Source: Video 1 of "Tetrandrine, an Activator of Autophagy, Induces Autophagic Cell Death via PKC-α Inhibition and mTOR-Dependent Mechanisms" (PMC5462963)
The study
The authors screen extracts of traditional Chinese medicinal herbs using a GFP-LC3 reporter in cultured cells. They then test what tetrandrine, a bis-benzylisoquinoline alkaloid from the root of Stephania tetrandra, does to autophagy and cell survival, and through which signalling pathways.

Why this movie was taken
It follows living cells over time under the compound, alongside counts made on fixed cells. MCF-7 human breast cancer cells were transiently transfected with GFP-LC3 (green), so not every cell is expected to be green. LC3 is an autophagy marker: it can be spread diffusely or gathered in bright dots (puncta), which are scored as a sign of autophagosomes. Grey is the differential interference contrast (DIC) image, overlaid with the green in a single panel. Cells were kept at 37°C in 5% CO2 and imaged by deconvolved widefield fluorescence with a 60x objective, every 5 min for about 6 h. Tetrandrine is given as 5 µM in the results and 10 µM in the methods. No untreated control is shown in this file. Scale bar 10.7 µm.

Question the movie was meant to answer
Does the distribution of GFP-LC3, or the appearance of the cells, change during tetrandrine treatment, and if so when and in which cells?

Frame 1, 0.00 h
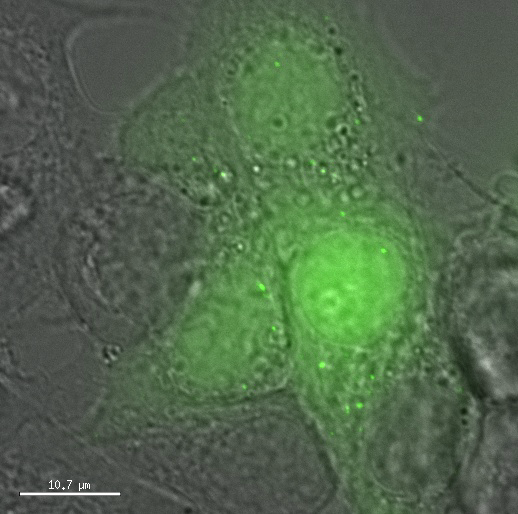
These MCF-7 cells run basal autophagy at a low level. GFP-LC3 lies mostly diffuse in the three clearly expressing cells, with only a handful of small puncta in each. A fourth cell, tucked beside the brightest one, carries a faint even haze a few times above that of fully dark neighbours, so it is probably a weak expressor; the untransfected cells provide only DIC contrast. Unlipidated LC3 is soluble and normally moves between cytosol and nucleus, which fits the strong nuclear signal, especially in the brightest cell. When autophagy starts, LC3 is coupled to phosphatidylethanolamine on the growing phagophore, so the reporter gathers into a dot. The closed autophagosome then fuses with a lysosome, where acid quenches GFP and proteases degrade it.

The puncta sit mainly in the cytoplasm around the nuclei, among the granules and vesicles visible in DIC, and are probably basal autophagosomes, though overexpressed LC3 can also aggregate. Those overlying nuclei may lie above or below them. The expressing cells are spread and closely apposed, without obvious blebbing or extensive vacuolation.

The experiment asks whether tetrandrine shifts LC3 from the soluble pool onto membranes. More puncta could mean faster autophagosome formation or blocked clearance; in other work, tetrandrine reduced acid quenching of GFP-LC3 in myoblasts, as chloroquine does (PMC9331307). GFP-LC3 alone cannot separate these. Whether the drug had already acted before this frame is unknown.

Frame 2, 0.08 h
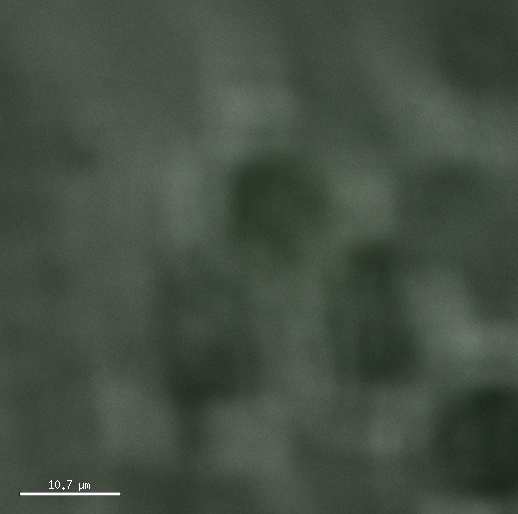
The state of autophagy in these MCF-7 cells cannot be read at this time point, because the focal plane has left the cells. The outlines, nuclei and granules of the untransfected neighbours vanish together with the GFP-LC3 signal, so the loss is not specific to the reporter.

The missing puncta therefore do not show that autophagosomes were cleared, and the lost nuclear signal does not show that LC3 left the nucleus or was degraded. Biology also argues against it: GFP is a stable protein, and lysosomal turnover consumes the membrane-bound LC3 inside autophagosomes, so it would not be expected to empty the large soluble pool of several cells within five minutes. Nor can the dark, blurred patches be taken as rounding or death.

The focus may have shifted when medium or drug was added, or through thermal drift, but that is a guess. The 0.00 h frame remains the only usable reference for puncta and cell shape.

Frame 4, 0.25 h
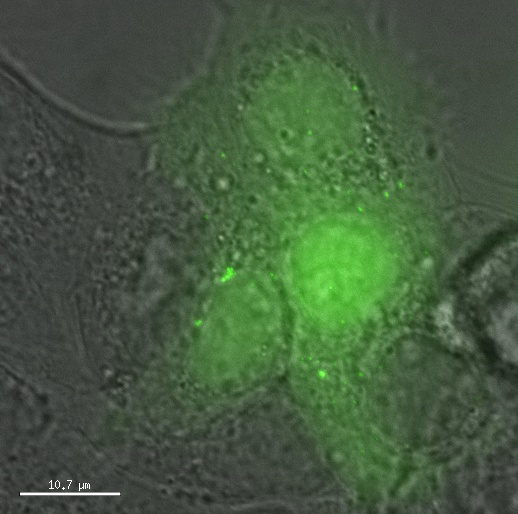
These MCF-7 cells still keep most of their GFP-LC3 in the soluble pool at 15 minutes, with no clear shift onto membranes. With focus restored, the three expressing cells again show diffuse cytoplasmic reporter and strong nuclear signal, which confirms that the earlier loss was optical.

Each cell carries some small puncta, mostly in granule-rich cytoplasm near the nucleus. The lower, dimmer cell has a compact cluster at its nuclear edge, possibly autophagosomes gathered by dynein-driven transport along microtubules, or an aggregate of overexpressed LC3. When it formed cannot be told across the blurred interval, and a slightly different focal plane could change the count.

Most vesicles seen by DIC lack reporter, so they are probably lysosomes, endosomes or lipid droplets. The expressing cells remain spread, without blebbing or large vacuoles. A rounded, refractile, untransfected neighbour could be mitotic, loosely attached or dying; one frame cannot tie it to tetrandrine.

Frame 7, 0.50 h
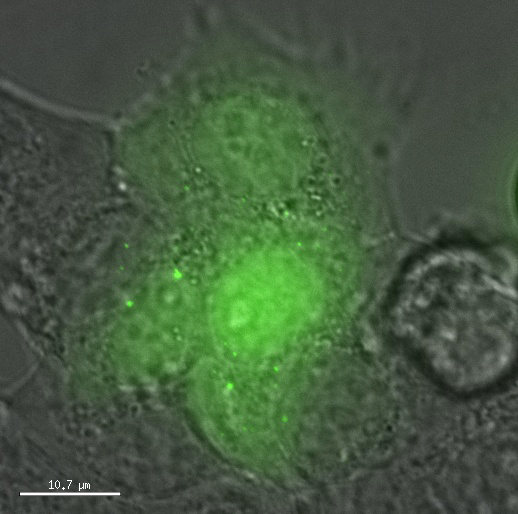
These MCF-7 cells are changing shape before their LC3 distribution changes. The brightest cell draws in its tapered extension by several micrometres, leaving a short, smooth-edged lobe. Thin, fibre-like strands border the upper cell, and a cell-free gap appears among the neighbours to the left. Contracting actomyosin or weakening adhesions would probably do this within minutes. Ordinary motility, recovery from handling and an early tetrandrine effect all remain possible, and with no control the movie cannot separate them.

Autophagy shows no sustained rise, as most GFP-LC3 stays diffuse. The dim cell's elongated cluster compacts to about one spot, which could be clustering or fusion of autophagosomes, a rearranged aggregate or a change of focus. The largest punctum in the bright cell lasts the whole interval, while smaller ones vary without accumulating. A persistent dot could be a long-lived autophagosome awaiting clearance or an aggregate.

The rounded neighbour remains round and refractile, neither dividing nor visibly fragmenting.

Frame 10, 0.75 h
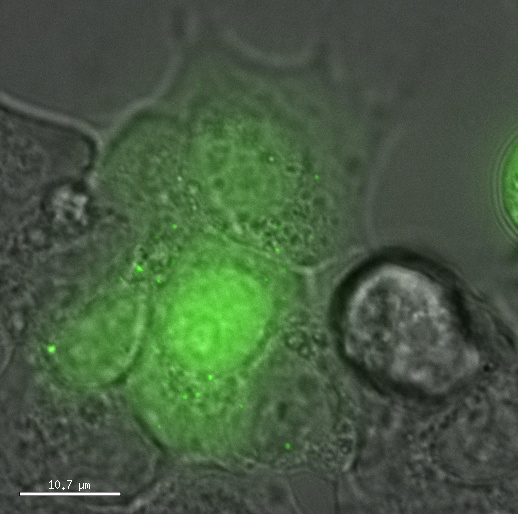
These MCF-7 cells are remodelling their contacts and edges while autophagy stays near its starting level. The bright and dim expressing cells and the rounded neighbour shift together by about 3 µm relative to the upper cell, so field drift cannot account for all of the motion. The upper cell's free margin forms smooth concave arcs between anchor points, as expected when contractile actomyosin pulls between adhesions. The bright cell's lobe broadens, and the dim cell appears as a sharper, more compact oval, partly perhaps through focus. A small refractile protrusion or fragment appears by an untransfected neighbour. Without a control, tetrandrine cannot be credited.

Most GFP-LC3 remains diffuse and nuclear, and puncta do not clearly increase. One dim-cell punctum probably moves several micrometres around the nuclear edge, through vesicle transport or cell rotation. The bright cell's largest punctum no longer stands out; small dots remain, so clearance, dispersal or a focal shift could explain it. The rounded neighbour becomes more ovoid but does not divide.

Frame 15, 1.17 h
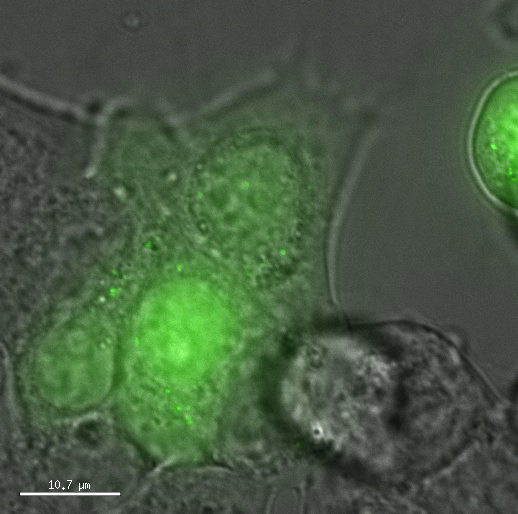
These MCF-7 cells are now pulling in their free edges while autophagy shows no sustained rise. The upper cell's top and outer margins retreat by several micrometres, and its outer edge becomes one long concave arc, consistent with contractile tension between the remaining adhesions. Slender finger-like projections, probably retraction fibres or filopodia, appear briefly at its margin during the withdrawal.

The rounded untransfected neighbour moves toward the expressing cells and partly covers their edge. From about 1.00 h a dark boundary increasingly separates it from a flatter, less refractile lobe. Division is possible, but the unequal halves fit partial respreading or a second cell rising beside it equally well.

GFP-LC3 remains mainly diffuse and nuclear. The dim cell's outer punctum persists to 1.08 h, then vanishes within five minutes through fusion and quenching, movement or loss of focus; the group near its inner end now appears as several small dots. A separate rounded expressing cell enters view with puncta, but its earlier state is unknown.

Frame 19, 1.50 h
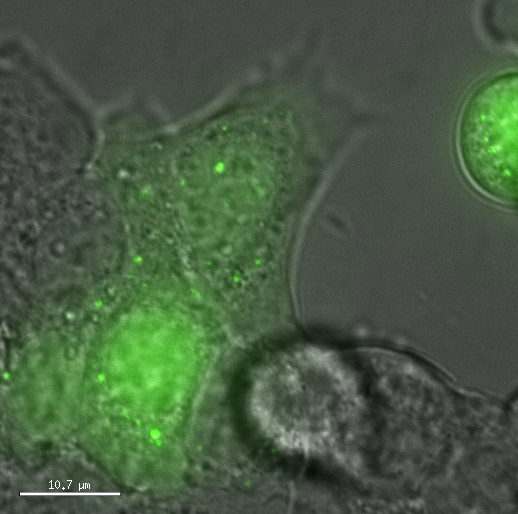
These MCF-7 cells now gather GFP-LC3 into more sub-micrometre dots and a few larger, brighter ones, the first change that builds over several time points; distinct puncta rise from about 10 to about 14. In the bright cell, small neighbouring puncta draw together by 1.33 h into one round spot about 1 µm wide with a smaller companion. In the upper cell, a punctum over the nucleus appears at 1.25 h, brightens and persists, and more dots are visible around it by 1.50 h. Growing autophagosomes, their clustering or fusion, or stalled clearance could all produce this, as could reporter aggregation. The nuclear outlines have softened, so a focal shift may inflate the count, but the persistent large spots are harder to explain that way. Most LC3 remains diffuse and nuclear.

The dim cell's outer-edge punctum is visible again from 1.25 h, so its loss at 1.17 h was more likely focus or movement than degradation.

The rounded neighbour stays round while its adjoining partner lies flatter, which favours two separate cells over respreading. The expressing cells show no blebbing or large vacuoles.

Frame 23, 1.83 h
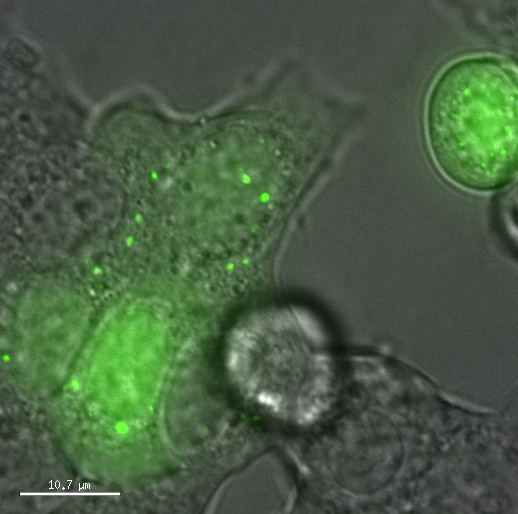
These MCF-7 cells strengthen the punctate LC3 pattern that began by 1.50 h, most clearly in and beside the upper cell. A second large GFP-LC3 punctum joins the one over its nucleus at 1.67 h, and both persist. A chain of bright dots also builds along its inner flank, in granular cytoplasm that borders the dim cell, so which cell owns these dots is uncertain. In the bright cell, the main spot and its companions form a short row by 1.67 h and one compact spot by 1.75 h, fitting clustering or fusion of autophagosomes, though aggregates could coalesce too. The accumulation outlasts a change of focus that sharpens the bright nucleus, which weakens the purely optical explanation. Faster formation and blocked clearance remain equally possible, and most LC3 is still diffuse.

The weakly expressing cell beside the bright one also shows a few faint dots by 1.67-1.83 h, among the granules next to the rounded neighbour. The upper cell raises a smooth, broad lobe beside its retracting tip, probably a local protrusion. The rounded neighbour becomes nearly circular as its flat partner reveals its own nucleus, supporting two separate cells. A gap opens among the lower cells, suggesting loosening contacts, without clear death.

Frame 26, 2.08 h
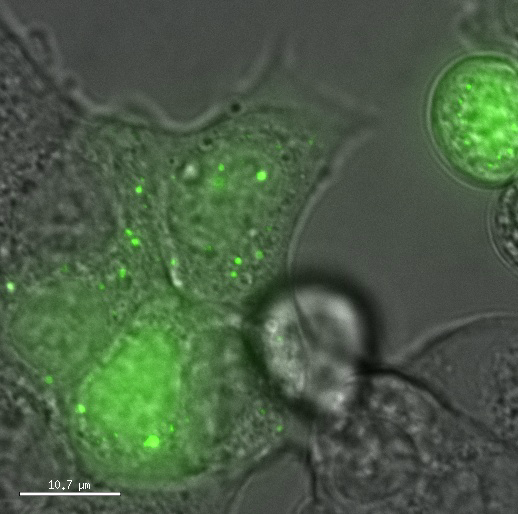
These MCF-7 cells add to their GFP-LC3 puncta while movement of the cells increases. Distinct puncta in the joined group rise from about 16 to about 22, over and beside the upper nucleus, while the bright cell keeps its large spot and lateral companion, and the flank chain and lower pair near the upper nucleus also persist. Formation therefore probably outpaces clearance, or clearance is slowed; focus may reveal some of the new dots. One of the two large puncta over the upper nucleus drifts inward until 2.00 h, then gives way to a blurred patch, through loss of focus or lysosomal quenching. A contour sharpens between this nucleus and the flank chain, so those dots may lie in an adjacent cell.

The upper cell's broad lobe flattens. The bright cell and rounded neighbour shift outward by about 3 µm; the latter's growing smooth part probably overhangs bare substrate, not a bleb. Meanwhile an untransfected cell advances a broad lamella by roughly 10 µm, presumably actin-driven, so the field is not uniformly retracting.

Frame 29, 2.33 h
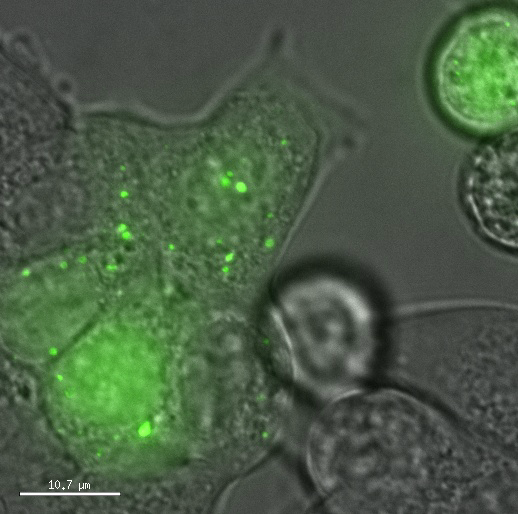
These MCF-7 cells keep their GFP-LC3 puncta and reposition them, rather than clearing them or making many more; the group holds about 22-23. Over the upper nucleus, the largest punctum moves about 3 µm in a step between 2.17 and 2.25 h, ending beside a second spot that is distinct again at 2.33 h. That spot's return favours loss of focus over quenching as the reason for its blurring at 2.08 h. The move may reflect microtubule transport, perhaps bringing autophagosomes together. The flank chain persists and the bright cell's main spot absorbs or overlaps its companion, again fitting slow turnover or stable aggregates. The short row along the dim cell's upper edge could lie in its neighbour. Most LC3 remains diffuse and nuclear.

The advancing lamella fills the notch beside the rounded neighbour by 2.17 h, then stalls, possibly through contact. The upper cell's outer corner withdraws slightly, leaving a thin peripheral veil. The separate rounded expressing cell and an untransfected partner shift several micrometres together, suggesting weak attachment, not proven death.

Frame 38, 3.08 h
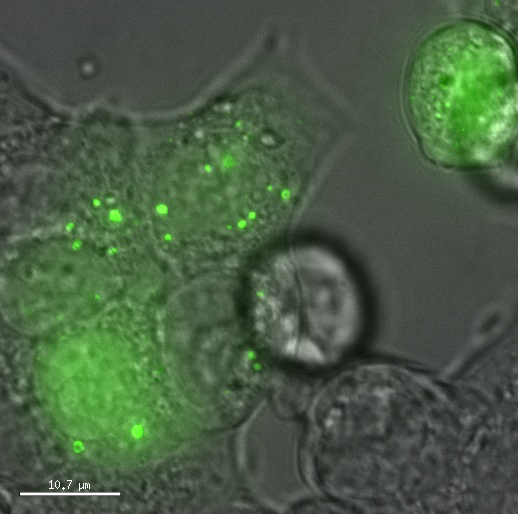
These MCF-7 cells enlarge their GFP-LC3 puncta rather than clearing them, while the number of distinct puncta stays near 21-25. Those covering more than about 0.5 µm² rise from about 8 to 11. Paired flank dots draw into one larger spot by 3.00 h, while the brightest punctum over the upper nucleus apparently moves about 6 µm to the nuclear periphery by 2.50 h, then stays nearby. Microtubule transport and fusion would fit. Near the bright cell's edge, a punctum about 1.2 µm wide now looks ring-like, as expected for LC3 on a vesicle membrane and less so for a solid aggregate, though defocus can also make rings. Formation and stalled clearance remain inseparable, and most reporter stays diffuse.

The upper cell's granular body draws inward, leaving a thin veil and a few refractile vesicles, possibly swollen lysosomes or endosomes. The lamella that had stalled retreats several micrometres from about 2.58 h, leaving a slender retraction fibre, so its earlier advance was transient. The rounded neighbour first edges outward to 2.50 h, then slides back over the weakly expressing cell, whose edge, granules and brightening puncta show through it; it has neither respread nor fragmented.

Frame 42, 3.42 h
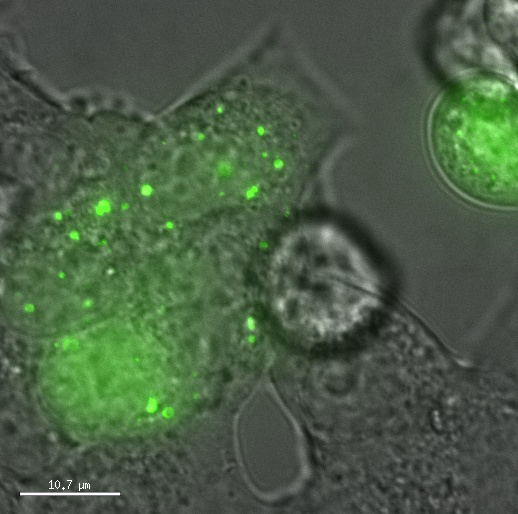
These MCF-7 cells add GFP-LC3 puncta and actively transport those they have. Distinct puncta rise from about 21 to 29, as several small ones emerge in and around the dim cell by 3.42 h and those of the weakly expressing cell brighten. A plane nearer the granular cytoplasm may be revealing some of them. The bright cell's ring-like punctum travels roughly 10 µm around the nuclear edge in about 20 minutes, passing the larger spot, which shifts only about 3 µm, without merging. Microtubule motors would probably do this. It still looks ring-like after moving, which favours a vesicle over a solid aggregate. Two outer-flank dots of the upper cell come into contact by 3.25 h. Most reporter remains diffuse, and formation and stalled clearance remain inseparable.

The separate rounded expressing cell becomes more circular and shifts about 5 µm, suggesting weak adhesion. It retains soluble reporter, which argues against membrane rupture. The other rounded neighbour slides outward, uncovering the weak cell's edge puncta. Small rounded bumps along the upper margin from 3.33 h could be ruffles or early blebs.

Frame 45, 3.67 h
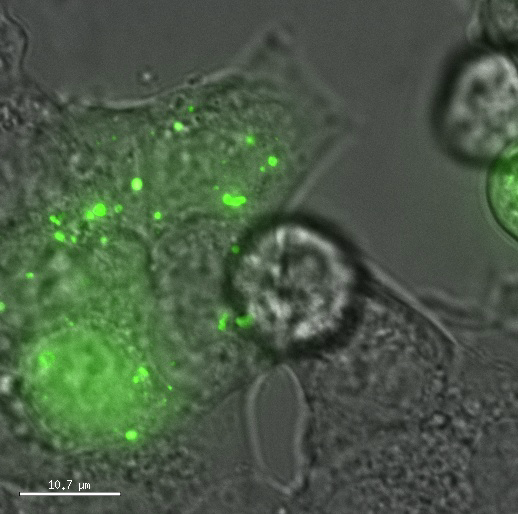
These MCF-7 cells keep sorting existing GFP-LC3 structures, with no clear rise in total number. In the bright cell, the paired large puncta separate to about 6-7 µm, one apparently going up the nuclear edge and the other staying low, although their identities could swap. The upper one now resolves into several touching dots, suggesting a vesicle cluster. In the upper cell, the contacting pair compacts by 3.50 h, then becomes a lobed body about 2.5 µm long from 3.58 h, possibly joined by the blurred spot over the nucleus. Transport with tethering or fusion would fit, as would coalescing aggregates. Most reporter remains diffuse, and flux is still unresolved.

The marginal bumps are gone by 3.67 h and the notch beside them fills into a smooth arc, so they were more likely ruffles or transient blebs than progressive apoptotic blebbing. The rounded expressing cell and its untransfected partner move together by about 7-8 µm, supporting weak attachment, while the intercellular gap narrows.

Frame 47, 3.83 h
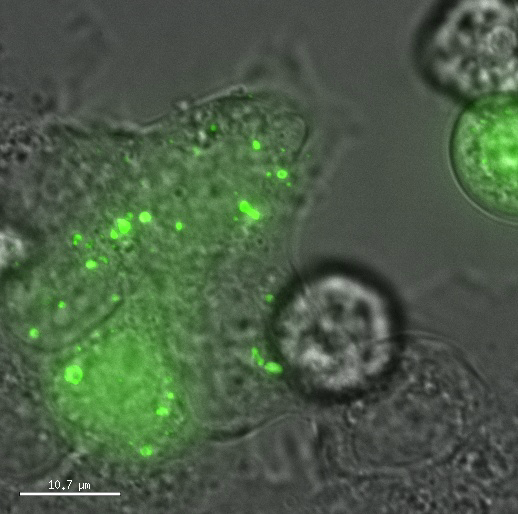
These MCF-7 cells now carry GFP-LC3 on larger, clearer vesicles while the group pulls tighter. In the bright cell, the blurred patch on the outer nuclear side resolves by 3.75 h into a ring nearly 2 µm wide that persists to 3.83 h, and a formerly solid spot in the upper cell also looks hollow. LC3 on a vesicle's limiting membrane fits better than an aggregate, although a better focal plane may be revealing older rings. They could be enlarged autophagosomes or, as weak bases cause in other work, swollen endolysosomes that acquire LC3. The upper cell's lobed body stays intact and turns, suggesting tethered vesicles. Number does not clearly rise, and flux remains unresolved.

The lower cells and rounded neighbour shift about 5-7 µm, the upper tip under 2 µm, so contraction or migration adds to any drift. The intercellular gap almost closes, and the flat partner's edge retreats into an arc. The separate rounded expressing cell moves the opposite way, still smooth and retaining reporter.

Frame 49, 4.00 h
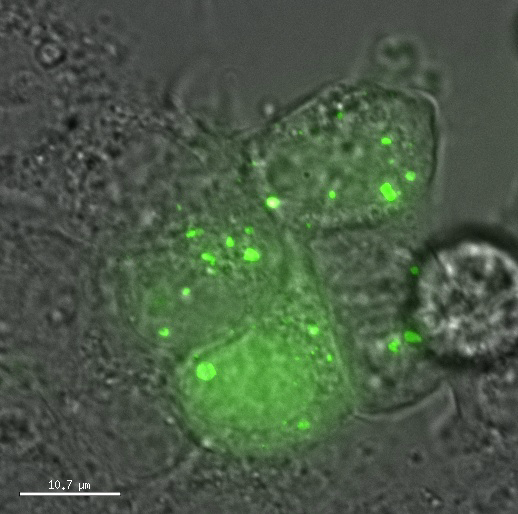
These MCF-7 cells now contract into separate, more sharply bounded bodies while keeping their GFP-LC3 vesicles. The upper cell rounds into a compact oval, its inner edge pulling away from the dim cell by 4.00 h, mostly within five minutes. Actomyosin tension pulling on weakened cell-cell junctions or adhesions would probably do this, although a changed focal plane may sharpen the borders. Puncta and untransfected neighbours also shift together by about 14 µm, so that displacement is mainly field movement, which also takes the separate rounded expressing cell out of view.

Two neighbouring flank dots separate from about 3 to 6 µm, one staying at the upper cell's border and the other among the dim cell's granules. This supports my 2.08 h doubt: the chain spans two cells. The bright cell's large vesicle stays on one side of its nucleus while the opposite puncta move roughly 7 µm, through transport or cell rotation.

A blurred, weakly fluorescent projection beyond the upper cell may be a ruffle or bleb. Puncta do not clearly increase, and flux remains unresolved.

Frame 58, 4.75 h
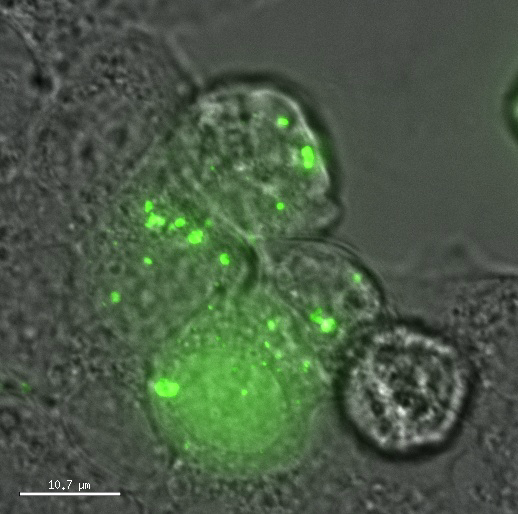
These MCF-7 cells have moved from pulling in edges to rounding up, with their GFP-LC3 vesicles clustering instead of clearing. The upper cell becomes a compact, refractile ball by 4.25 h, throws out ragged, angular protrusions by 4.50 h, then closes into a smooth dome by 4.75 h. This cycle fits strong actomyosin contraction with transient ruffles or blebs, not one-way fragmentation. Its blurred projection is gone by 4.17 h. The weakly expressing cell beside the bright one also contracts, from a flat sheet into a rounded lobe, and a sharp cleft now divides the cells, suggesting weaker contacts.

That weak cell's two large puncta touch by 4.08-4.25 h and stay together while the rounded neighbour slides about 9 µm along the group; by 4.75 h one looks ring-like, so low expression does not prevent large LC3 vesicles. The bright cell's ring widens into an elongated, probably paired structure, while many small dots speckle its cytoplasm next to the weak cell. The upper cell's lobed body persists. Total number changes little, at about 25-33.

The bright cell retains diffuse and nuclear reporter, arguing against membrane rupture. Rounding may signal drug stress, but without a control neither cause nor flux is settled.

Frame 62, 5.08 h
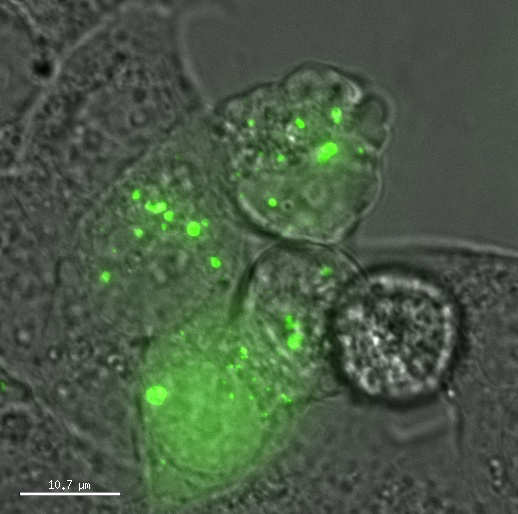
The upper MCF-7 cell now blebs instead of simply rounding. Its smooth dome gives way to a blurred edge by 4.92 h, then to several rounded, granule-poor lobes along the free margin by 5.08 h. Cortical actomyosin pressure probably pushes out membrane where it has come loose from the cortex. Its granules crowd to one side while a smooth nucleus with a nucleolus stays visible and unfragmented, so this is stress or early death at most, not proven apoptosis.

More small GFP-LC3 puncta appear in its granular cytoplasm from 5.00 h, though rounding may simply have brought them into focus. The large lobed body now lies farther inside, mainly because the margin expanded past it. The dim cell's puncta keep their arrangement, fitting slow turnover; flux remains unresolved.

The bright cell changes oppositely, spreading into a tapered tail while keeping nuclear reporter. Its paired body alternates between round and bilobed, so fusion is unproven. The rounded neighbour slides 5-6 µm along the group, leaving a thin strand, probably a retraction fibre.

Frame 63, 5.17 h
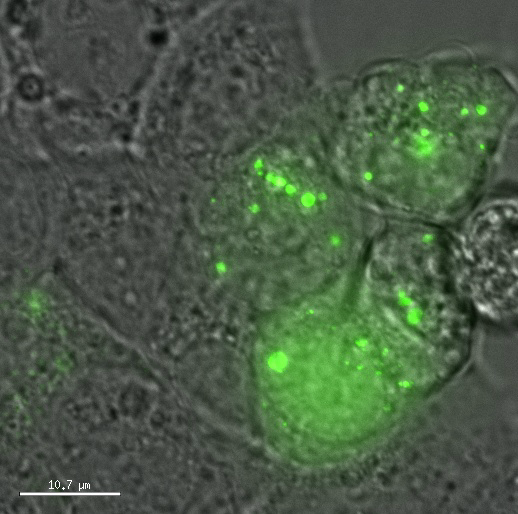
The upper MCF-7 cell pulls back its blebs, so the membrane bulging at 5.08 h is at least partly reversible. Within five minutes its separate lobes give way to a lower, broader, angular margin with only faint bumps on top. Reassembly of cortical actin beneath the detached membrane, with some respreading, would probably do this, and it argues against committed apoptosis so far. Its large lobed GFP-LC3 body becomes a diffuse patch with a small dot beside it while nearby puncta stay sharp. A shift in depth or a loosening vesicle cluster could explain that.

The bright cell withdraws its tapered tail into a rounded edge, so that extension was transient too. Its vesicle, about 2 µm wide, looks single and round, and nuclear reporter remains. The dim cell's puncta keep their row, fitting slow turnover, with flux unresolved.

The cells shift together by about 13 µm, mainly field movement, bringing a weak expressor into view. Beyond that shift, the rounded neighbour slides about 5 µm toward the upper cell.

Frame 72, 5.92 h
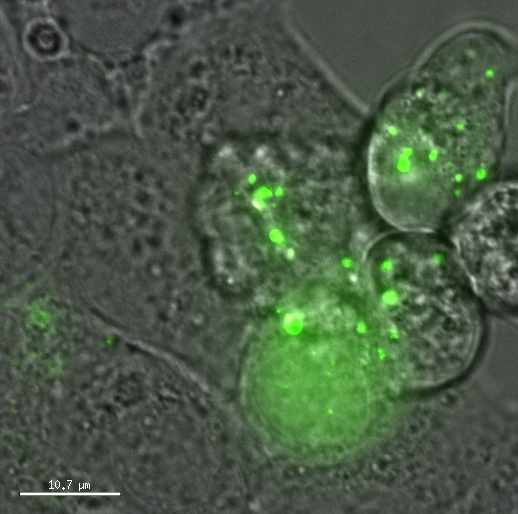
These MCF-7 cells complete the change from a joined cluster to rounded bodies with few shared borders. The upper cell and the weakly expressing cell become smooth ovals by 5.50 h, and the upper cell then elongates into a blunt lobe as its contact with the dim cell opens. Actomyosin tension with weakening adhesions would probably do this. The dim cell contracts last, becoming granular and lumpy-edged from about 5.58 h, possibly through surface blebbing. Neighbours farther away stay spread, so any drug response is uneven.

GFP-LC3 structures persist and rearrange without clearly multiplying. The upper cell's lobed body is sharp again by 5.33 h, so focus explains its 5.17 h blur better than loosening. The dim cell's row bunches into a clump, and the weak cell's largest punctum, about 2 µm wide, looks hollow. The bright cell's vesicle moves about 6-7 µm along the nuclear edge within five minutes by 5.58 h, then returns past its start by 5.92 h, through transport or contraction. That cell still retains nuclear reporter, arguing against membrane rupture. Flux and tetrandrine's role remain unresolved.

